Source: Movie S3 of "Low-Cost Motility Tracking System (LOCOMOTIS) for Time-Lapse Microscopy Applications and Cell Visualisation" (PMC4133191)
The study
The authors build a time-lapse system from inexpensive inverted USB digital microscopes, a heated chamber and open-source software, and test whether it can be used to film and track several kinds of moving cells.

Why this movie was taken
It is one of the proof-of-concept cell tracking recordings. It shows SC5 cells, a mouse juvenile Sertoli cell line, seeded in a 96-well plate in phenol red-free DMEM with 10% serum, to about 20-30% confluence, and kept at 37°C without a CO2 supply. No treatment or chemoattractant is described. The cells are unstained and lit from overhead by an external LED lamp; there is no fluorescent marker, and grey levels only reflect transmitted light. Single panel, 640×480 pixels, converted to 8-bit and drift-corrected in ImageJ, so blank or streaked image borders can come from the stabilisation. One image per minute for 1 hour (60 frames). No scale bar or clock; the stated horizontal field of view at the tracking magnification is about 0.99 mm.

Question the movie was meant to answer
Can individual SC5 cells be followed with this system, and how do they move, and how fast, over one hour?

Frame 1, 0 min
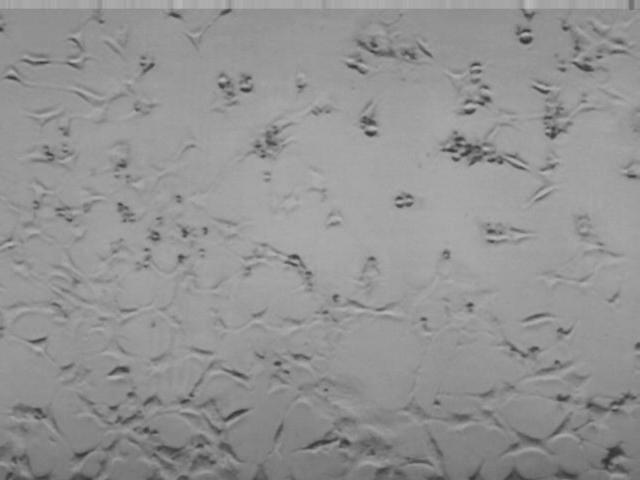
SC5 cells, a line derived from juvenile mouse Sertoli cells, are attached to the plastic as a sparse, uneven culture. In the testis, Sertoli cells are polarised epithelial cells that sit on a basement membrane, join through tight and adherens junctions, and support germ cells. Separated on plastic with room to move, such cells typically crawl: actin polymerisation pushes out protrusions, integrin adhesions grip the serum-protein-coated surface, and actomyosin pulls the rear forward. With no chemoattractant described, the movie asks how far and how directionally individual cells travel in an hour.

At the start, many cells are already spread into spindles or multipolar shapes with long, thin processes, so they are adherent and probably under tension. Along one side of the field and through the middle they line up end to end in arcs and meshes around cell-free spaces, suggesting contact between neighbours, although junctions cannot be resolved. Elsewhere, compact, refractile cells sit singly, in pairs or in clumps; they could be poorly attached, dividing or dying, and shape alone cannot decide. Open ground lies beside the clusters, so some cells have space to migrate. Without CO2, bicarbonate-buffered medium may drift alkaline, a possible influence on motility. A single frame shows shape, not movement.

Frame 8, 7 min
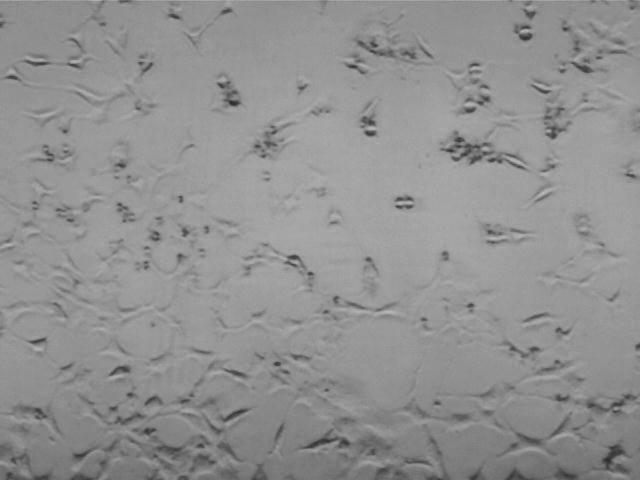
Most SC5 cells hold position over these seven minutes, and the spread cells keep their end-to-end meshes. That fits slow mesenchymal crawling: cultured adherent cells often move well under 1 µm/min, so a few micrometres would barely show here.

The exception is a compact, refractile cell that closes on its neighbour. It shifts about 18 µm in the first minute, then creeps roughly another 11 µm at a falling rate until the two lie against each other, while the neighbour stays put. The jump is too fast for ordinary crawling and more likely reflects a loosely attached cell rolling or being pulled by a tether; the field was still settling in these first minutes, so a mechanical nudge could have started it. The decelerating approach would suit elastic recoil. Tracking it would overstate motility, and contact alone does not show that a junction has formed.

Elsewhere, remodelling is subtler. A faint, flat cell near the centre draws in from an arch to a more compact shape, probably by actomyosin retraction, and a cell below it narrows. The isolated refractile doublet straightens and its lobes look more closely apposed; it could be daughters after division or two adhering cells, since no cleavage was seen.

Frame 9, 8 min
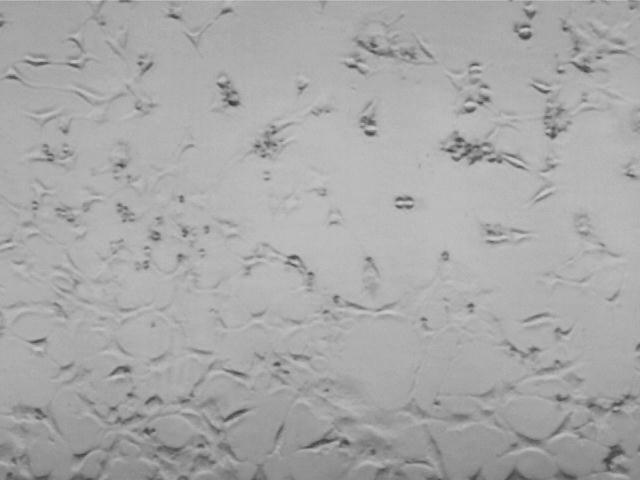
Over this single minute the SC5 cells hold their positions and shapes. The spindle cells, the arcs of cells around open spaces and the refractile clumps all keep their outlines, and the whole field simply looks brighter, which reflects lighting or exposure rather than the cells. This is what slow, adhesion-limited crawling predicts: at under about 1 µm/min, a cell would move roughly one pixel or less. Protrusions may still be extending and adhesions turning over, but at a scale this optics cannot resolve.

The refractile doublet stays put with both lobes in place, and it neither separates nor flattens, so whether it is a pair of daughters or two adhering cells remains open. The compact cell that jumped earlier also stays beside its neighbour, which supports a brief passive displacement rather than sustained migration. The thin bridges in the mesh persist too, so any tension they carry appears balanced by their attachments for now.

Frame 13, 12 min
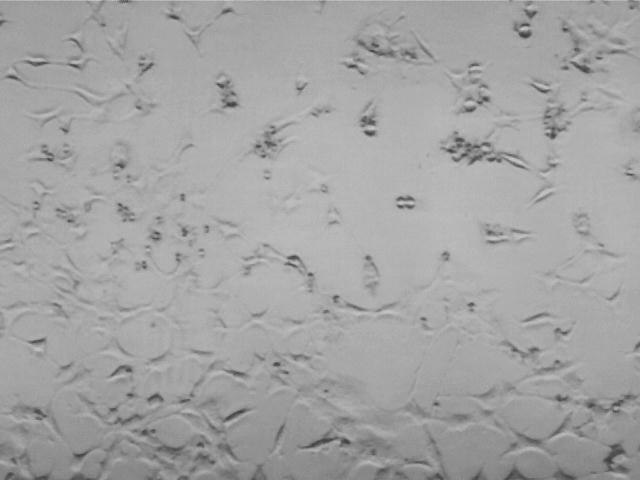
SC5 cells remain largely anchored over these four minutes, but a few isolated cells near the centre change shape without clearly travelling. The small faint cell beside the compact cell described earlier now shows a pale, flat fan next to its refractile body, emerging from about 10 minutes. This probably reflects actin-driven lamellipodial spreading, although it is too faint to measure. Its neighbour below becomes narrower and taller, and the elongated cell beneath that gains a crisper, more tapered outline, consistent with actomyosin drawing in its edges. Fine processes also look sharper elsewhere, so a slight focus change may contribute.

The refractile doublet stays in place with a somewhat clearer cleft between its lobes. That would suit daughter cells nearing separation, but equally two adhering cells; neither lobe has flattened. The mesh and clumps persist, so shape change outpaces net displacement, as expected when protrusions form before adhesions release at the rear.

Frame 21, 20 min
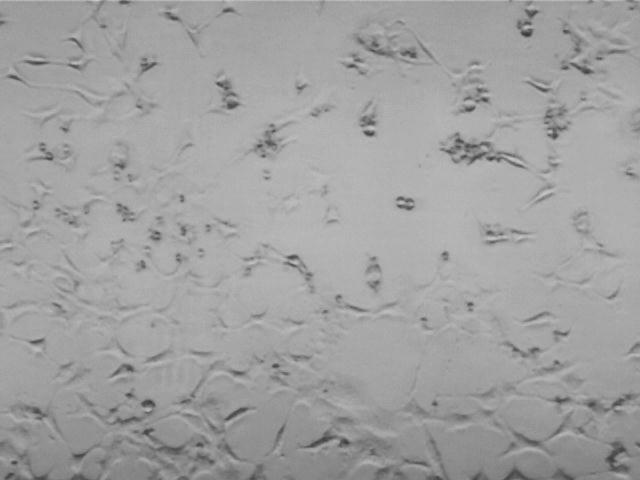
An SC5 cell in the dense mesh rounds up, the clearest single-cell change so far. Angular and still partly spread at 12 min, it pulls in at about 13 min and is a smooth, refractile ball by 14-15 min; its body shifts about 11 µm by 16 min and creeps another 3 µm by 20 min. Cortical actomyosin contraction with loss of adhesions would produce this. Entry into mitosis is a good candidate, but early death or simple detachment could look the same, and no cleavage or blebbing is visible. The shift probably reflects recoil toward remaining attachments rather than crawling.

The isolated tapered cell below the centre loses an anchor. A fine thread that had run from its tip toward the small faint cell disappears between about 16 and 17 min, leaving a short stub, and the body thickens into a lens between tapered ends at the same time. Contraction may have snapped the thread, or its release may have let the body shorten; one-minute sampling cannot order them.

The doublet's axis tilts slightly, implying weak anchorage, yet its lobes stay together. Near the upper cluster, a spindle cell's process bridges to the neighbouring clump by about 17 min, probably by protrusion. Most other cells remain anchored.

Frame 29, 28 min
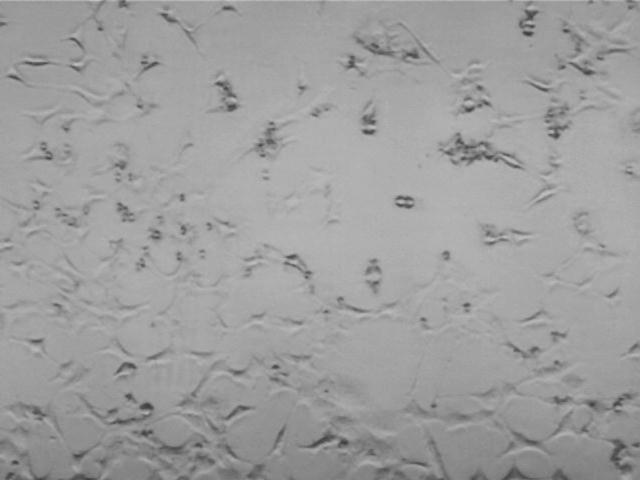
SC5 cells exchange attachments over these eight minutes, while most bodies stay in place. A slender three-armed cell strung between two neighbours loses one arm: the arm thins, breaks at about 26-27 min and leaves a stump, while the cell stays joined end to end with its other neighbour. Tension exceeding adhesion along that arm would explain the break.

Spreading begins elsewhere. In the refractile clump reached by the upper cluster's process, the uppermost cell loses its bright and dark edges as it thins, and the small central cell that had put out a pale fan becomes a faint strand by 28 min while its neighbour fades. Flat cytoplasm bends little light; slight blur may add to the effect, but nearby rounded cells keep their contrast.

The refractile doublet levels out with a less distinct cleft, so adhering cells and joined daughters both remain possible. A separate rounded cell touching a triangular neighbour turns lobed at about 23-25 min; respreading, blebbing or division could look like this.

The mesh cell that rounded by 14-15 min stays compact, without visible cleavage, but creeps about 6 µm, so it is not fully anchored. The thickened cell below the centre largely holds its shape.

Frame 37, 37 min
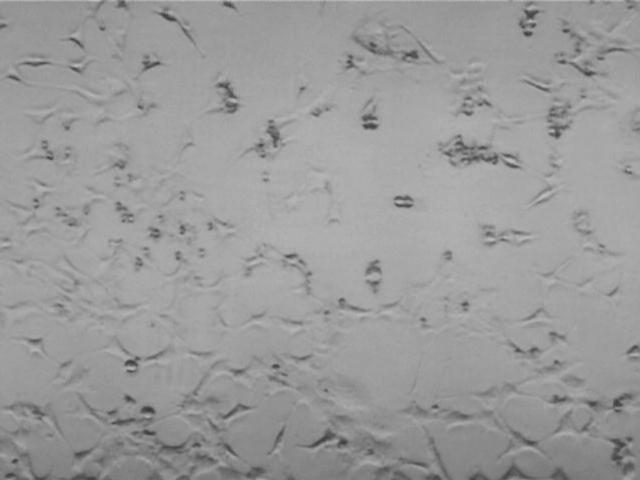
A second SC5 cell in the dense mesh rounds up, repeating the behaviour of the nearby cell that rounded by 14-15 min. It is angular at 28-29 min, draws in its corners by about 32-33 min and is a small refractile ball by about 35 min, its centre shifted roughly 10 µm toward the junction of neighbouring processes. Cortical actomyosin contraction with adhesion loss probably drives this, and remaining attachments may pull the body along. Mitotic entry is plausible, but neither rounded cell visibly cleaves, so detachment or stress remains possible.

The compact cell above the doublet advances about 9 µm into its forked process, roughly 1 µm/min. A cell pulling its rear toward a front anchor would do this, although contraction of the process could drag a weakly attached body just as well. The three-armed cell withdraws its broken stump by about 33 min and becomes a straight spindle aligned with its remaining neighbour, so losing one anchor reorients it along the other.

The clump beside the upper cluster keeps flattening. The doublet's cleft grows less distinct, so calling it two cells is less secure, and within the cluster left of centre one cell becomes more compact by 36-37 min. Most of the mesh stays put.

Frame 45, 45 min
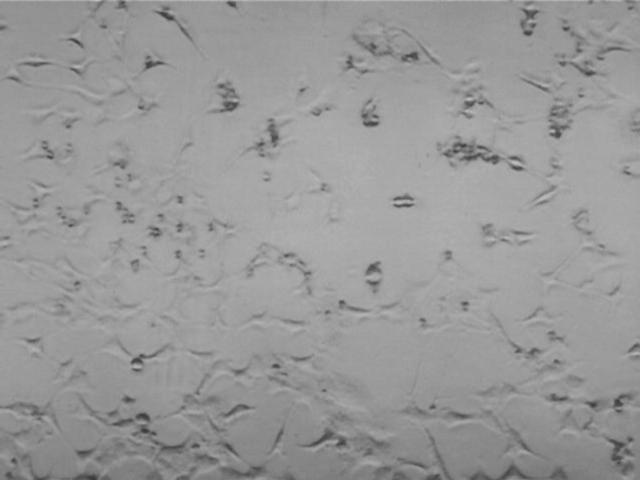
The SC5 cells that rounded in the dense mesh keep moving without respreading. The more recent one moves about 11 µm along the junction of neighbouring processes, roughly 1.3 µm/min. The other had been creeping at about 0.6 µm/min, then shifts some 10 µm toward the cells beneath it between about 42 and 45 min. Such movement in rounded cells probably reflects tugging by remaining tethers or contracting neighbours, so their tracks may overstate crawling. Neither visibly divides; in the first to round, about 30 minutes without cleavage does not exclude mitosis.

A tapered cell at the end of the large clump swells into a lens-shaped, refractile body, consistent with actomyosin contraction. The cell above the doublet advances about another 4 µm into its shortening forked process and then halts at about 43 min, ending its steady approach. The faint central cell regains a compact body, so its earlier thinning was reversible.

The doublet lengthens from about 34 to 42 µm and gains pointed ends, while its width changes little. It is probably putting out opposed protrusions rather than flattening as a whole, but the protruding edge cannot be resolved. Most mesh cells remain anchored.

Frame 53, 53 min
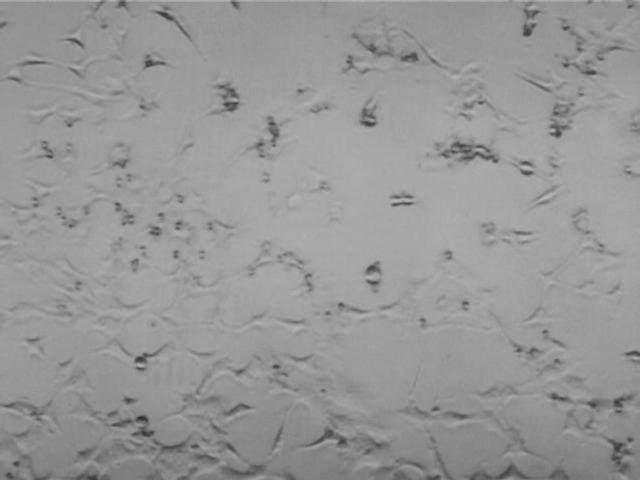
The lens-shaped SC5 cell at the end of the large clump pulls away from it. It moves about 17 µm outward, most of it by 49 min at roughly 3 µm/min, then slows, with a thin strand stretching back to the clump and another outward to a spindle-shaped neighbour. The refractile body suggests weak spreading, so release of its inner end followed by recoil toward the outer anchor is a likely explanation; active traction through the outer process remains possible.

The clump beside the upper cluster spreads further. Its last large refractile body flattens, and a slender process runs out from its base, so cells there seem to be regaining adhesion while others contract.

A flat, arched cell among the spread cells loses one arm and narrows, and the tapered cell below the doublet becomes slightly more oval. The more recently rounded mesh cell creeps about 5 µm, mostly before 50 min, and shows no cleavage. The doublet is now about 45 µm long, and a notch reappears in its upper edge. That makes two joined lobes easier to believe again, without showing whether they are daughters. Most mesh cells stay anchored.

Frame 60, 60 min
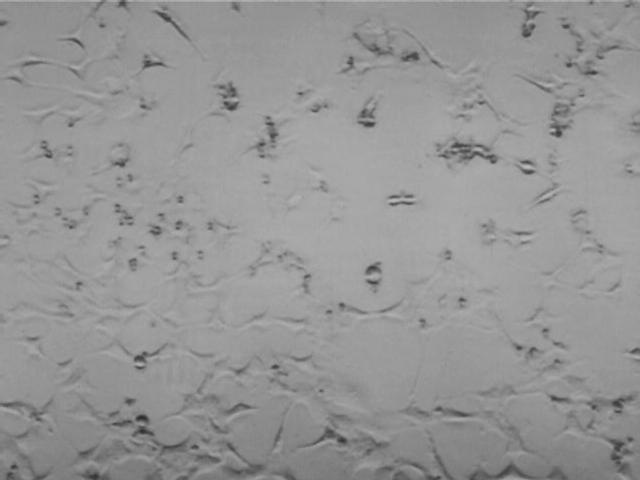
The SC5 cells end the hour mostly anchored, with remodelling still outpacing travel. The lens-shaped cell beside the large clump has stalled, shifting about 2 µm and still joined by its strand, so its outward movement was a short burst, probably halted by balanced tension. The clump beside the upper cluster is now mostly flat and low in contrast, as expected if its once refractile cells have respread, though slight softening of the whole image adds to this.

The arched cell below the tapered one draws into a smoother, deeper curve with a continuous outer arm, as expected for a contractile edge strung between two adhesions. In the mesh, one of two fine vertical processes fades from view, probably by retraction, and a star-shaped cell loses its clear arms.

The doublet lengthens slightly more at its tips, and the notch between its lobes persists. Neither rounded mesh cell cleaves or respreads, and both are almost still; the first has been round for about 45 minutes, which neither proves nor excludes mitosis. Over the hour, tracks would therefore mix slow crawling with passive jumps and changes in cell shape.

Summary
SC5 cells grip the plastic through adhesions, push out processes with actin and pull in their edges with actomyosin; these mechanisms are known from other adherent cells and inferred here. Over the hour the cells changed shape more than they travelled, and most mesh cells stayed anchored in arcs around open spaces. One compact cell jumped about 18 µm in the first minute and closed on its neighbour over the next six, probably passively. Two mesh cells rounded, by about 15 and 35 min, and were displaced without visible cleavage or respreading. The isolated tapered cell thickened as a fine thread from its tip vanished at 16-17 min, and was nearly oval by 60 min. A spindle cell in the upper cluster bridged to the adjacent clump by about 17 min, and that clump's refractile cells then flattened. A three-armed cell lost one arm at about 26-27 min and became a straight spindle. A cell above the doublet advanced about 14 µm between 27 and 43 min. A cell at the end of the large clump became lens-shaped by 45 min, moved about 17 µm outward by 53 min, and stalled. The doublet's cleft became less distinct, then a notch returned as it elongated with pointed tips.

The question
Partly answered. Isolated, high-contrast SC5 cells can be followed throughout: the doublet, the tapered cell and the lens-shaped cell are recognisable from 0 to 60 min. Faint, flat cells and those within clumps or the dense mesh are harder to follow as whole cells. Cell edges and bodies that could be followed from the start had a median net displacement of about 7 µm, and nine in ten moved less than about 14 µm, so net speeds were mostly below 0.25 µm/min; small residual image drift is included. Faster episodes were brief: about 3 µm/min for the lens-shaped cell (45-49 min), about 1.3 µm/min for a rounded mesh cell (37-45 min), about 1 µm/min for the cell above the doublet (27-43 min), and the early jump. Apart from that jump, the two rounded cells were among the largest movers, at roughly 30-35 µm each, so the fastest tracks need not be the best crawlers. No shared direction is evident. A different mouse Sertoli line is described as markedly motile, with large lamellipodia on glass (PMC8460069), so the slowness here may reflect the line, the medium or the short recording. One field and one hour cannot give a population speed.

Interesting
First, the two mesh cells round up and the tapered cell becomes oval, yet none visibly divides. This could be mitosis, detachment, or stress from alkaline medium without CO2. In other cells, partial loss of adhesion alone triggers actomyosin-dependent rounding that resembles mitotic rounding (PMC10165398). The rounding is clear, its cause uncertain. Longer imaging with a DNA dye and a death marker, with and without CO2 or HEPES, would separate these.

Second, the upper cluster's process reaches the neighbouring clump by about 17 min and persists to 60 min, while the clump's cells flatten. It could be exploratory protrusion leading to adhesion, or a cell stretched between two anchors; the flattening may be unrelated respreading. I am fairly sure of the bridge and the flattening, unsure of adhesion or of any link between them. Membrane and actin labels with N-cadherin staining would test it.

Third, tension seems to run along thin strands and edges. The tapered cell thickens as its thread disappears, the three-armed cell straightens after its arm breaks, and the arched cell below the tapered one smooths into a deeper curve by 60 min. I am moderately confident; the order of break and contraction is unresolved. Laser cutting should cause recoil, and blebbistatin should slacken the strands if myosin II supplies that tension.

